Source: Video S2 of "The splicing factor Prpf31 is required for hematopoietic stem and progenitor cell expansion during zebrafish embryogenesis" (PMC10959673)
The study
The authors use a zebrafish line in which the splicing factor gene prpf31 was knocked out with CRISPR/Cas9, and compare homozygous mutants (prpf31-/-) with wild-type siblings to ask what the gene does in embryonic blood formation, in both the early (primitive) and the later (definitive) waves.

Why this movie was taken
It is one of four live recordings of blood circulation: siblings and mutants, each at 36 hours and 3 days postfertilization. This one is a prpf31-/- embryo at 36 hours postfertilization; Video S1 is its sibling counterpart. The view is a single panel of one whole living embryo in transmitted light, with no fluorescent marker or stain described, so moving blood cells have to be seen by their own contrast. The methods name an Olympus BX53 microscope. No clock, labels or scale bar are visible in the frames supplied; frame interval, playback speed and scale are not stated. The file holds 585 frames.

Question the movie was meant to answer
What does blood circulation look like in a prpf31-/- embryo at 36 hours postfertilization, and does it differ from that of a sibling?

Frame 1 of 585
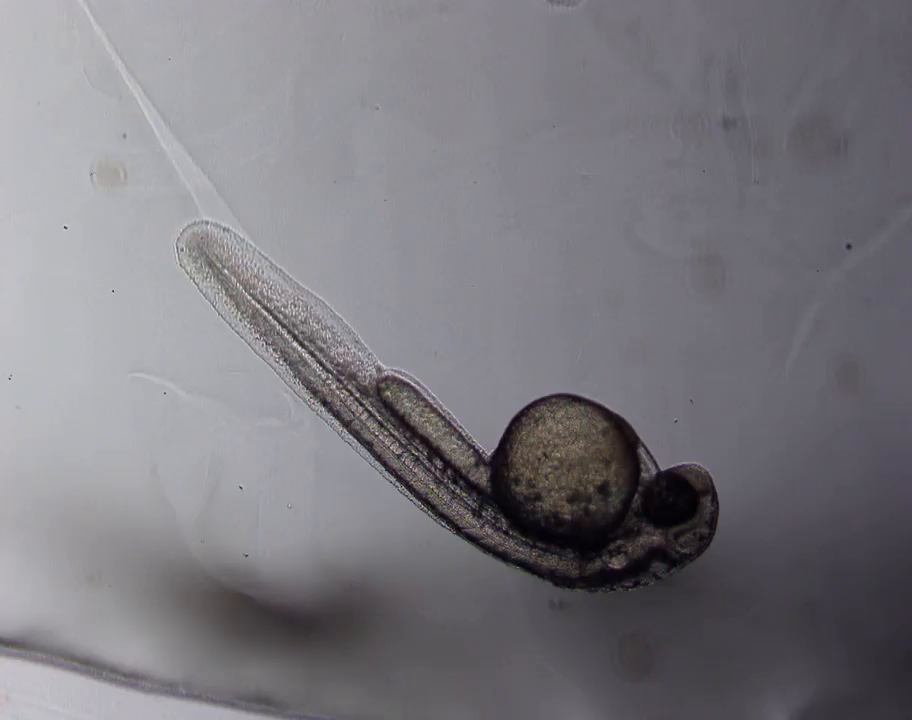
A zebrafish embryo labelled prpf31-/- lies on its side, with its heart in the small clear space between yolk and head. In a wild-type embryo at 36 hours, the heart drives blood out through the dorsal aorta and caudal artery beneath the notochord. Blood returns through the caudal and cardinal veins and sweeps over the yolk in the common cardinal veins. The cells carried at this age are mostly primitive erythrocytes, made earlier in the intermediate cell mass, while the first definitive stem cells are emerging from the aortic floor. Prpf31 helps assemble the U4/U6.U5 tri-snRNP, so its loss could impair splicing in rapidly dividing, differentiating blood precursors. The movie asks whether cells still circulate; sparse flow could reflect too few cells, a weak heart or defective vessels.

The embryo has formed its main body plan: the eye is dark, pigment cells dot the yolk, and notochord, yolk extension and tail fin fold are all distinct. The pericardium shows no obvious swelling. Coarse cell-sized grains fill the tissue between notochord and ventral fin behind the yolk extension, where the caudal vein plexus should lie. They may be blood cells or stationary mesenchyme; only movement can tell, so one still leaves circulation undetermined.

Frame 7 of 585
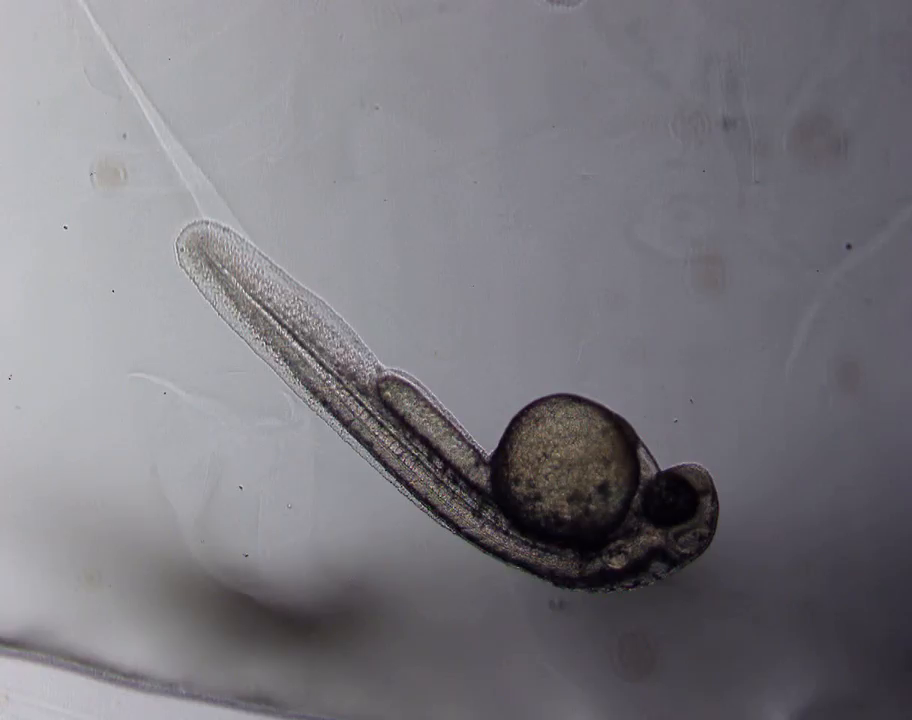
Blood is already circulating. Between these few moments, cell-sized grains beneath the notochord shift along the trunk aorta and caudal artery toward the tail, while those in the caudal vein plexus shift back toward the trunk. The opposite directions on the two sides of the tail are what a closed loop should give, and they rule out a whole-tail movement or a flicker of texture. The grains are most likely primitive erythrocytes, the main circulating cell at this age.

The arterial cells advance roughly twice as far per step as the venous ones. That fits a narrow vessel fed directly by the heart, draining into a plexus whose combined channels are wider. The trunk, tail tip, yolk and head hold still, so muscle contraction is not moving the blood. Anaesthesia is probable, though a pause between movements is possible. So the heart is pumping, vessels in the trunk and tail are open and cells fill them. The stretch covers only part of a heartbeat, so it cannot yet show rhythm.

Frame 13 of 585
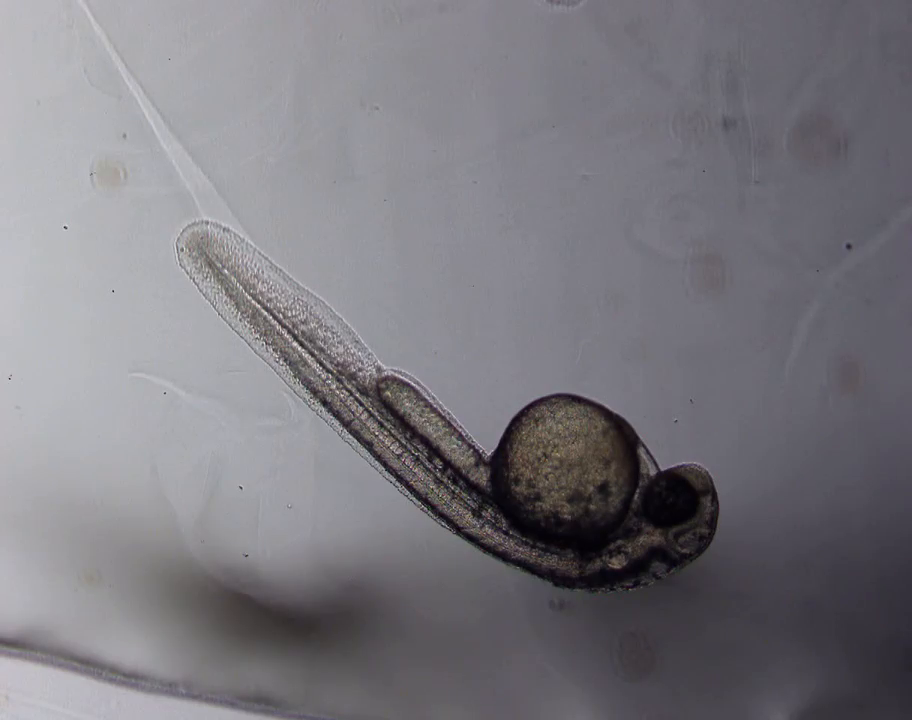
The circulation is in the slow part of its pulse. Erythrocytes in the trunk aorta and caudal artery still move tailward, but each step is now less than half as long as a few frames ago, and cells in the caudal vein plexus also creep more slowly toward the trunk. This is what would be expected late in the interval between two ejections, when pressure in the aorta has run down and nothing has replaced it.

Flow slows without reversing. In a young heart with immature valves some backflow would not be surprising, so continued forward drift suggests that the vessel walls, or the heart tube's own sequence of contraction, keep some pressure on the blood. The granular tissue ventral to the notochord changes its fine pattern while its outline stays fixed, because the cells move inside stationary channels. The skin, fin fold and muscle over the vessels do not travel with them. Only one fresh step falls well inside this stretch, so the slowing is clear but its exact timing is not.

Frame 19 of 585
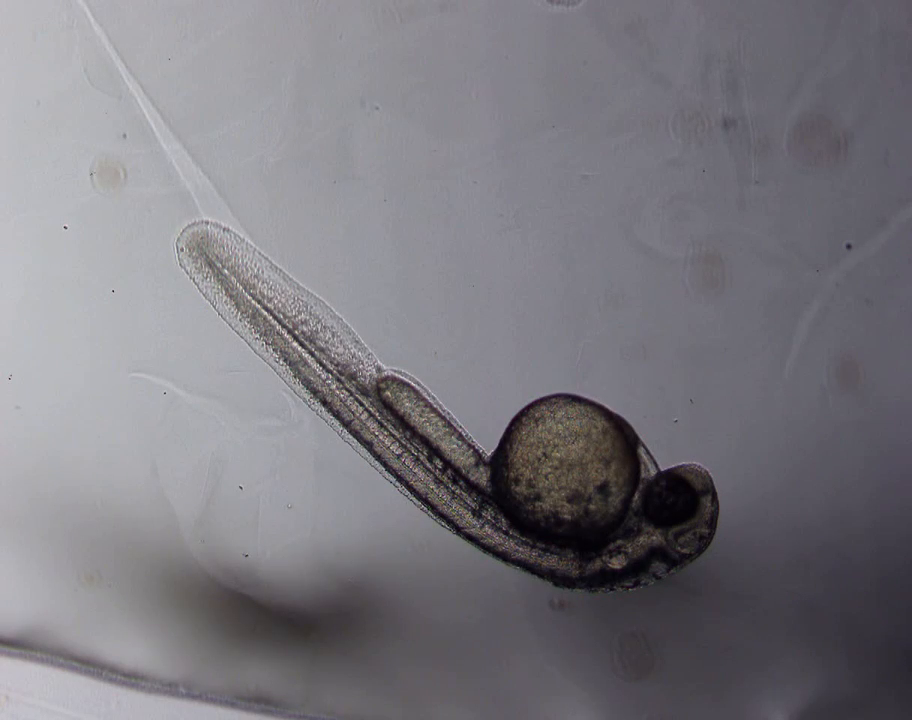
The heart ejects and the arterial pulse rises. The beating tissue in the space between yolk and head changes shape, and erythrocytes in the trunk aorta, which had been creeping, lengthen their tailward steps two- to threefold within a few frames. By the end of this stretch they jump so far between sampled moments that individual cells can no longer be paired with confidence, as expected when a cell travels more than the spacing between neighbours.

The caudal vein plexus lags. Its cells keep their slow drift toward the trunk while the artery is already accelerating, and only begin to quicken at the end. Pressure reaches the veins after passing through the connections at the end of the tail, and the wide plexus probably damps and delays it. The coupling of heart movement to arterial surge shows that this heart is pumping effectively enough to drive blood through the whole tail. I cannot separate atrium from ventricle here, because the eye covers part of the heart.

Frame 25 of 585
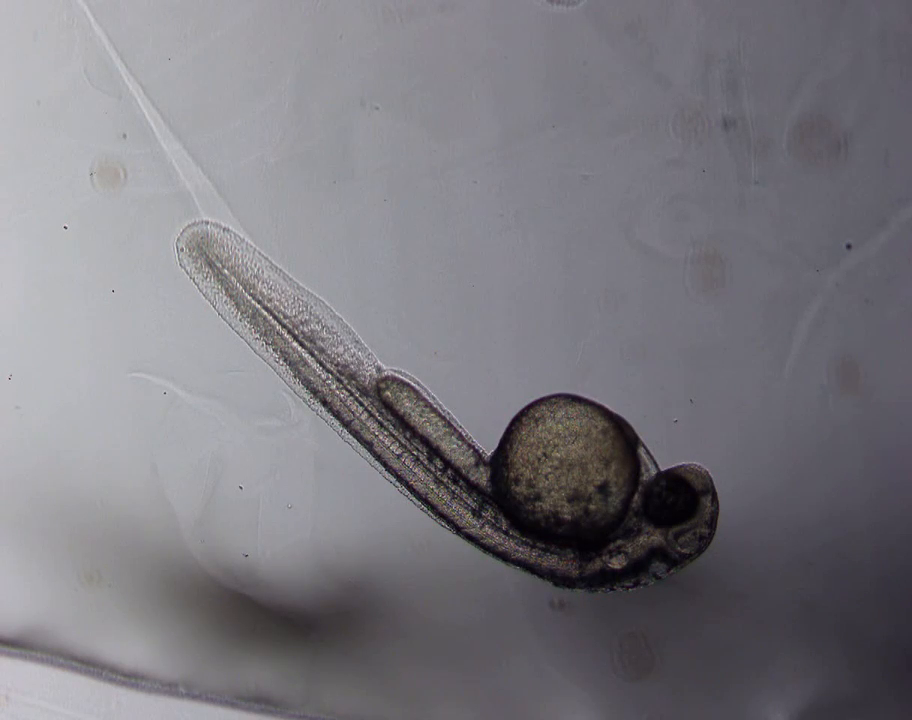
The pulse now reaches the venous side. Erythrocytes in the caudal vein plexus take their longest steps toward the trunk, two to three times those during the slow phase, while arterial cells still run fast toward the tail and start to decelerate. The venous surge following the arterial one is the expected order for a wave of pressure passing from heart to artery to plexus.

This also makes some explanations unlikely. A failing heart would leave cells pooled and jostling in place, and unperfused tail vessels would show no through-flow at all; here cells enter and leave the plexus. A severe shortage of primitive erythrocytes would leave long empty stretches of vessel, yet the plexus channels are crowded with moving cells. If prpf31 loss has reduced the number of primitive erythrocytes, the reduction is too mild to be obvious by eye. One full heartbeat has just about elapsed since the start, so its regularity cannot yet be judged.

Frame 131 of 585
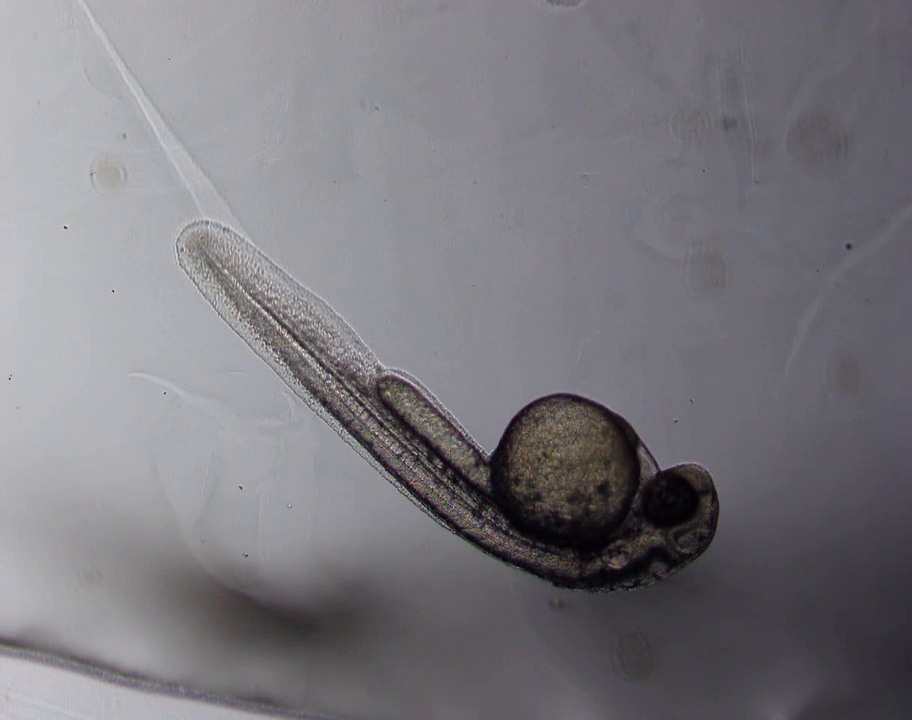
The heart beats steadily, about four times over this stretch, with one beat every 24 to 26 stored frames, and blood circulates throughout. Movement of erythrocytes traces the loop: they run tailward in a single straight artery beneath the notochord, turn back some way before the tail tip, and return through several branching channels of the caudal vein plexus, which converge behind the yolk extension. From there fainter, patchy movement continues along the trunk beside the artery, probably in the posterior cardinal vein.

Several venous channels carrying cells at once is the normal stage of the plexus at this age. In other work, wild-type embryos have a primitive plexus by 32 to 36 hours, and flow narrows to its most ventral branch by about 48 hours (PMC10706262). So nothing in this vascular pattern points to a vessel defect. The embryo's trunk and tail stay in place, the pericardial region does not swell and no pool of cells builds up. The sustained stillness favours anaesthesia over a pause between movements.

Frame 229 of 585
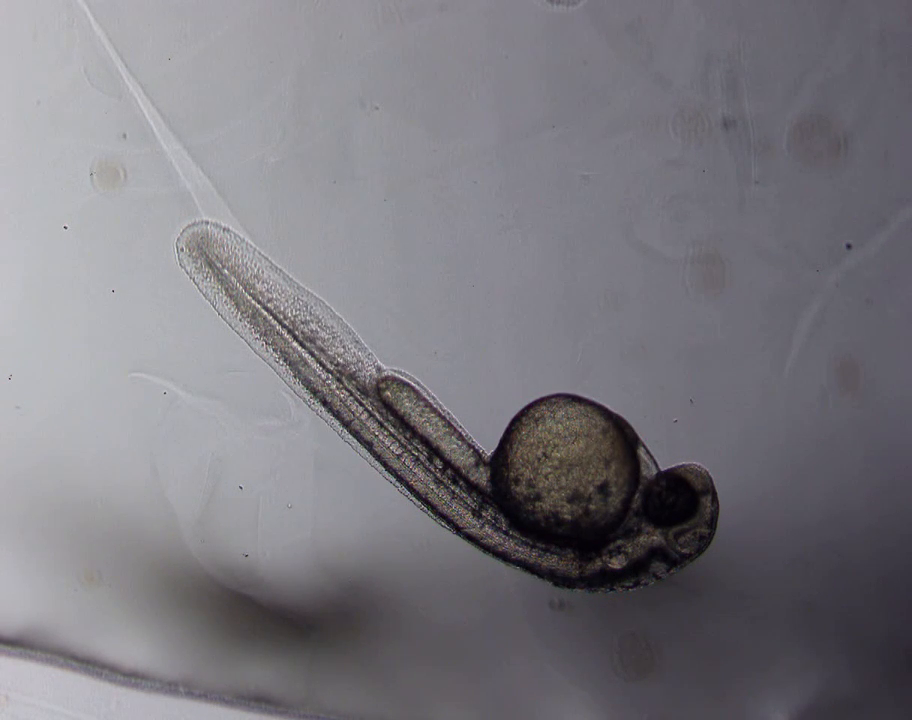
Blood returns to the heart across the yolk. A broad band of faint, moving cells crosses the head-side half of the yolk, travelling from the dorsal side toward its ventral, heart-side margin, where the common cardinal vein should deliver blood to the heart. The band is wide and its cells drift more slowly than those in the artery, as expected where venous blood spreads as a sheet under the skin before entering the inflow end of the heart.

With this return limb visible, the main parts of the circuit can be followed: heart, artery, plexus and yolk vein. About four more beats pass at the same rhythm, tailward arterial flow and trunkward venous flow continue, and the tail, pericardial region and yolk keep their outline. No stagnant pool collects beneath the notochord or on the yolk, which fits the heart clearing what returns to it. The yolk cells are seen against opaque yolk and have low contrast, so I can judge their direction but not their number.

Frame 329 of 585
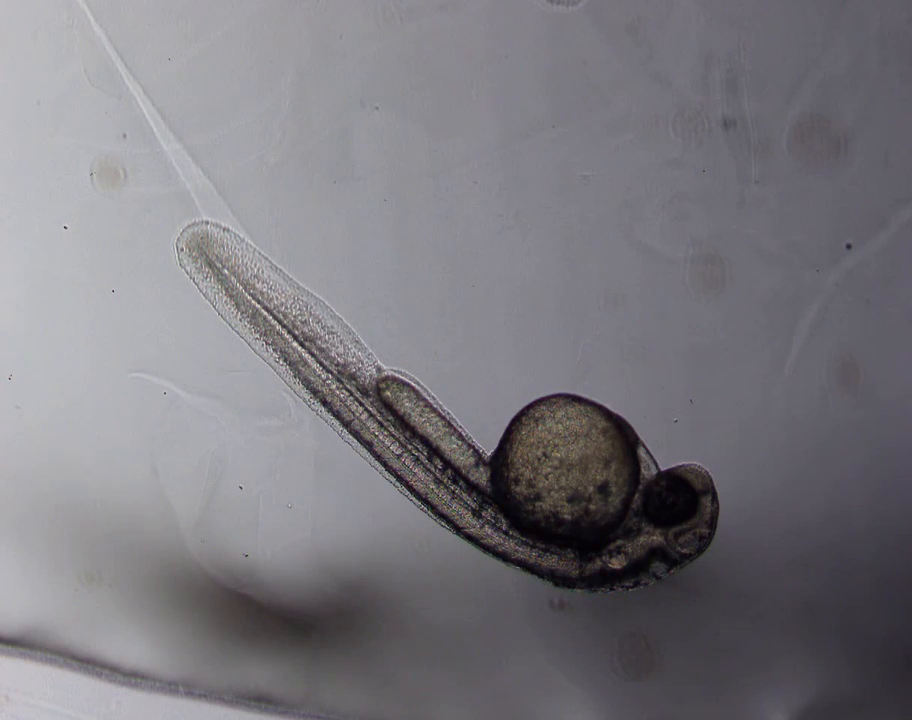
Circulation continues unchanged, with four more heartbeats at the same spacing, and the vessels remain well stocked with cells. Moving cells fill the branching channels of the caudal vein plexus and follow one another closely in the artery. Much of the granular tissue just behind the yolk extension is therefore circulating blood, seen between stationary islands of mesenchyme that do not move with it.

This speaks to the blood-formation question. In other work, zebrafish gata1 (vlad tepes) mutants cannot complete primitive erythropoiesis and lack visible circulating blood cells from the onset of circulation (PMC3410305). This embryo looks nothing like that, so its primitive wave has produced and released erythrocytes in quantity. It could still carry fewer than normal, or cells with less haemoglobin, since transmitted light shows their outlines and motion but neither a count nor their globin content. The definitive wave is also hidden, because stem cells leaving the aortic floor at this age are few and unmarked.

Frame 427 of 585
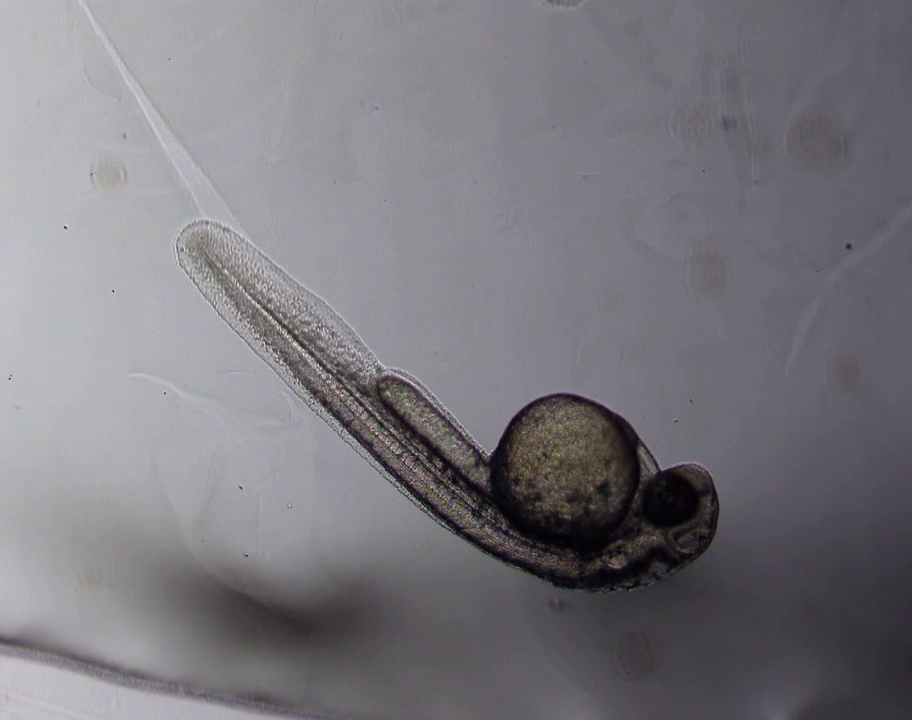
The circulation holds a steady state. The heart adds about four beats without a missed or early one, arterial cells keep running tailward, and venous cells in the plexus keep speeding up and slowing down once per beat. That a venous stream still carries the heart's rhythm shows a low-resistance path from artery to vein, which fits a young tail where blood passes through short, wide connections rather than a fine capillary bed.

The plexus neither darkens nor clears on average, so as many erythrocytes leave it as arrive. A weakening pump or a developing block would be expected to break that balance by piling cells up in the veins or over the yolk, and neither happens. If the embryo is anaesthetised, the drug could be slowing its heart, so the rate alone would not show a prpf31 effect even if the frame interval were known. The regular rhythm and the unswollen pericardium both point to adequate pumping at this stage.

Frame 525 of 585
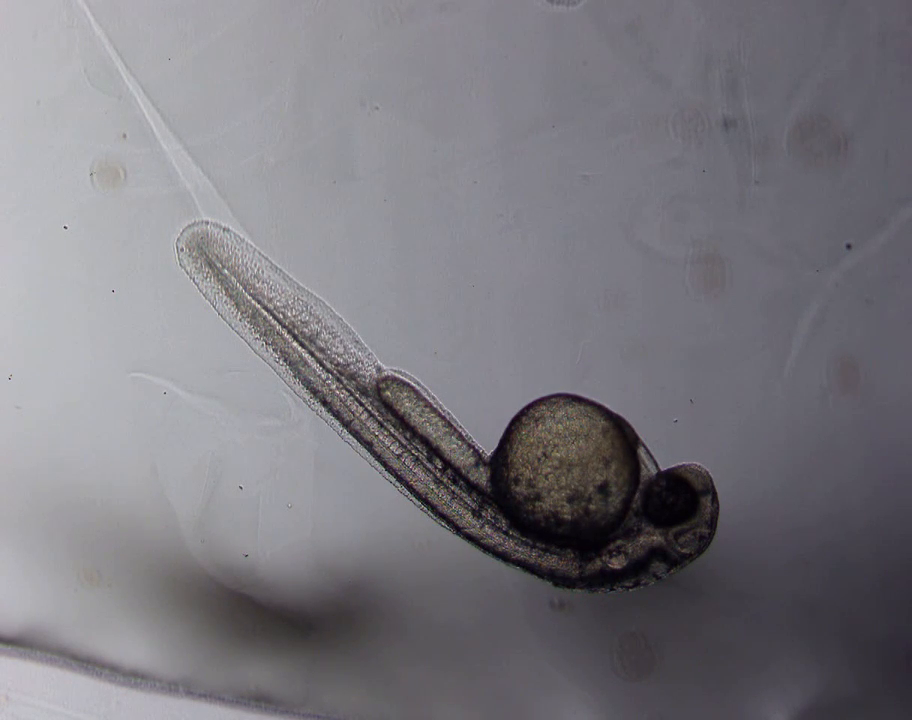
Blood keeps circulating at the same rhythm, about four beats in this stretch, with tailward arterial flow, trunkward flow through the plexus and drift over the yolk toward the heart. The dark eye, pigmented yolk and perfused plexus agree with one another: in wild-type embryos circulation starts at about 24 to 26 hours, and this embryo has clearly passed that step. Neither the body nor the circulation shows a gross delay.

A working circulation in a prpf31 mutant at this age has a plausible reason. In other work on a prpf31 knockout, the transcript was maternally supplied, the protein was markedly reduced but still present at 36 and 48 hours, and gross body defects became obvious only at 60 hours (PMC7913766). Primitive erythrocytes are specified within the first day, so enough maternal Prpf31 may remain to splice their transcripts. Blood made later would depend more on the embryo's own gene. That is a guess here, since nothing in this movie reports Prpf31 or splicing.

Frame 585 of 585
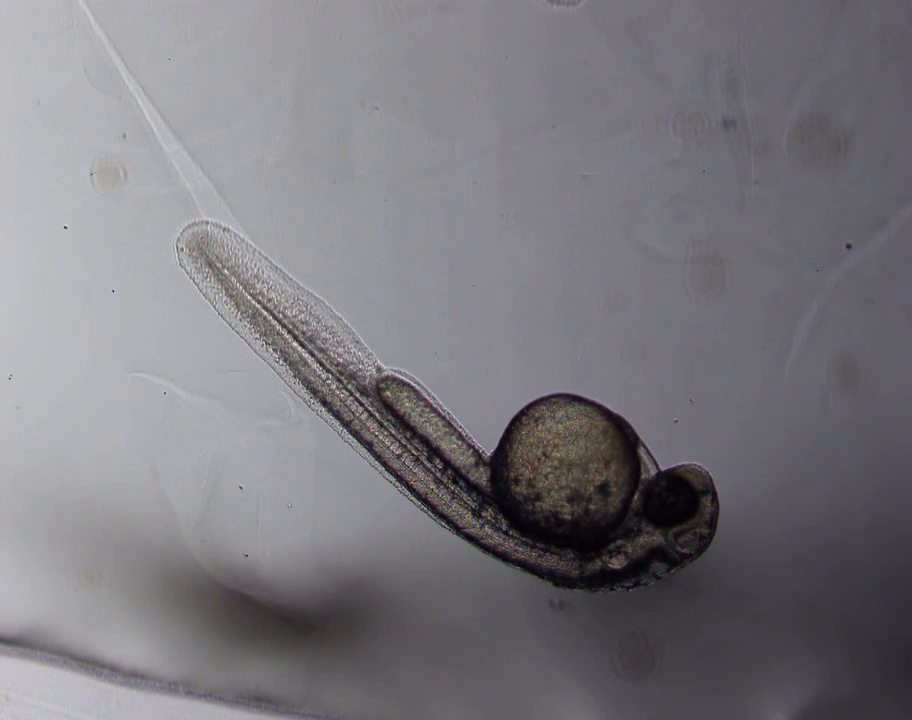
The recording ends with the embryo's circulation still running: about three more beats, erythrocytes passing tailward beneath the notochord, back through the caudal vein plexus, and over the yolk toward the heart. From first frame to last the heart beats about 24 times at even spacing, flow never stops or reverses for long, and no blood pools. The body stays still throughout, so the movement seen is that of the blood and heart.

This embryo therefore has a working heart, open vessels in trunk and tail, and many circulating cells at 36 hours. Loss of prpf31, if the label is right, has not abolished the output of the primitive wave by this stage. A milder shortage is not excluded, because the cells cannot be counted here, and globin or haemoglobin staining would be needed to detect it. Nor does the movie report on definitive stem cells, whose loss would show in circulating blood only later, once primitive erythrocytes need replacing.

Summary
In a wild-type zebrafish at 36 hours, the heart drives primitive erythrocytes out along the dorsal aorta and caudal artery; they return through the caudal and cardinal veins and across the yolk. Prpf31 helps assemble the tri-snRNP needed for splicing, so its loss could starve fast-dividing blood precursors of correctly spliced transcripts. This embryo, labelled prpf31-/-, circulates blood throughout. Its heart, between yolk and head, beats about 24 times, once every 24 to 25 stored frames. Erythrocytes run tailward in the artery, turn back before the tail tip, return through several channels of the caudal vein plexus and drift over the yolk toward the heart. Each beat makes the arterial cells surge, and the venous cells follow slightly later. Trunk, tail and yolk hold still, with no swelling around the heart and no blood pool. The supplied kymograph crosses a non-living edge, so it says nothing about flow. Frame interval is unknown, so the beat cannot be turned into a rate.

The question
The movie answers its first half clearly: circulation in this embryo is vigorous, pulsatile and well stocked with cells, so absent flow, pump failure and unperfused trunk and tail vessels are all excluded. A modest fall in erythrocyte number or haemoglobin is not. The second half cannot be answered safely. Video S1, the sibling, shows the same flow pattern, with nearly the same beat spacing in frames, but its embryo matches this one in pose, yolk pigment, fine tissue texture and vessel pattern. It appears to be the same individual, slightly shifted. If so, one label is wrong and the pair is not a comparison of genotypes. The 3-day movies do differ: the sibling's trunk vessels and heart are full of moving blood, while in the mutant the heart beats but no trunk stream is detectable.

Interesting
First, the sibling and mutant movies at 36 hours appear to show one embryo. I am confident of the match, but not of which label is right or how it arose. The original recordings and genotypes of the filmed embryos would settle it.

Second, if the label is right, primitive blood circulates at 36 hours and visible flow is lost by 3 days. Maternal Prpf31 may carry the first wave; in other work some protein persists at 36 and 48 hours in prpf31 mutants (PMC7913766). My confidence is low, because the two ages are different embryos and the 3-day loss could also come from a weak heart or closed vessels. Filming genotyped embryos repeatedly, with gata1 and vessel reporters, would test it.

Third, body and head form give no sign of a defect yet. The head and dorsal trunk look dark, but tissue thickness and lighting could explain that, and published prpf31 mutants have a visibly smaller head only from 60 hours, although retinal cell death is raised by 36 hours (PMC7913766). I am moderately confident that morphology is not informative at this age; acridine orange or TUNEL staining beside head measurements would show whether cells are already dying.

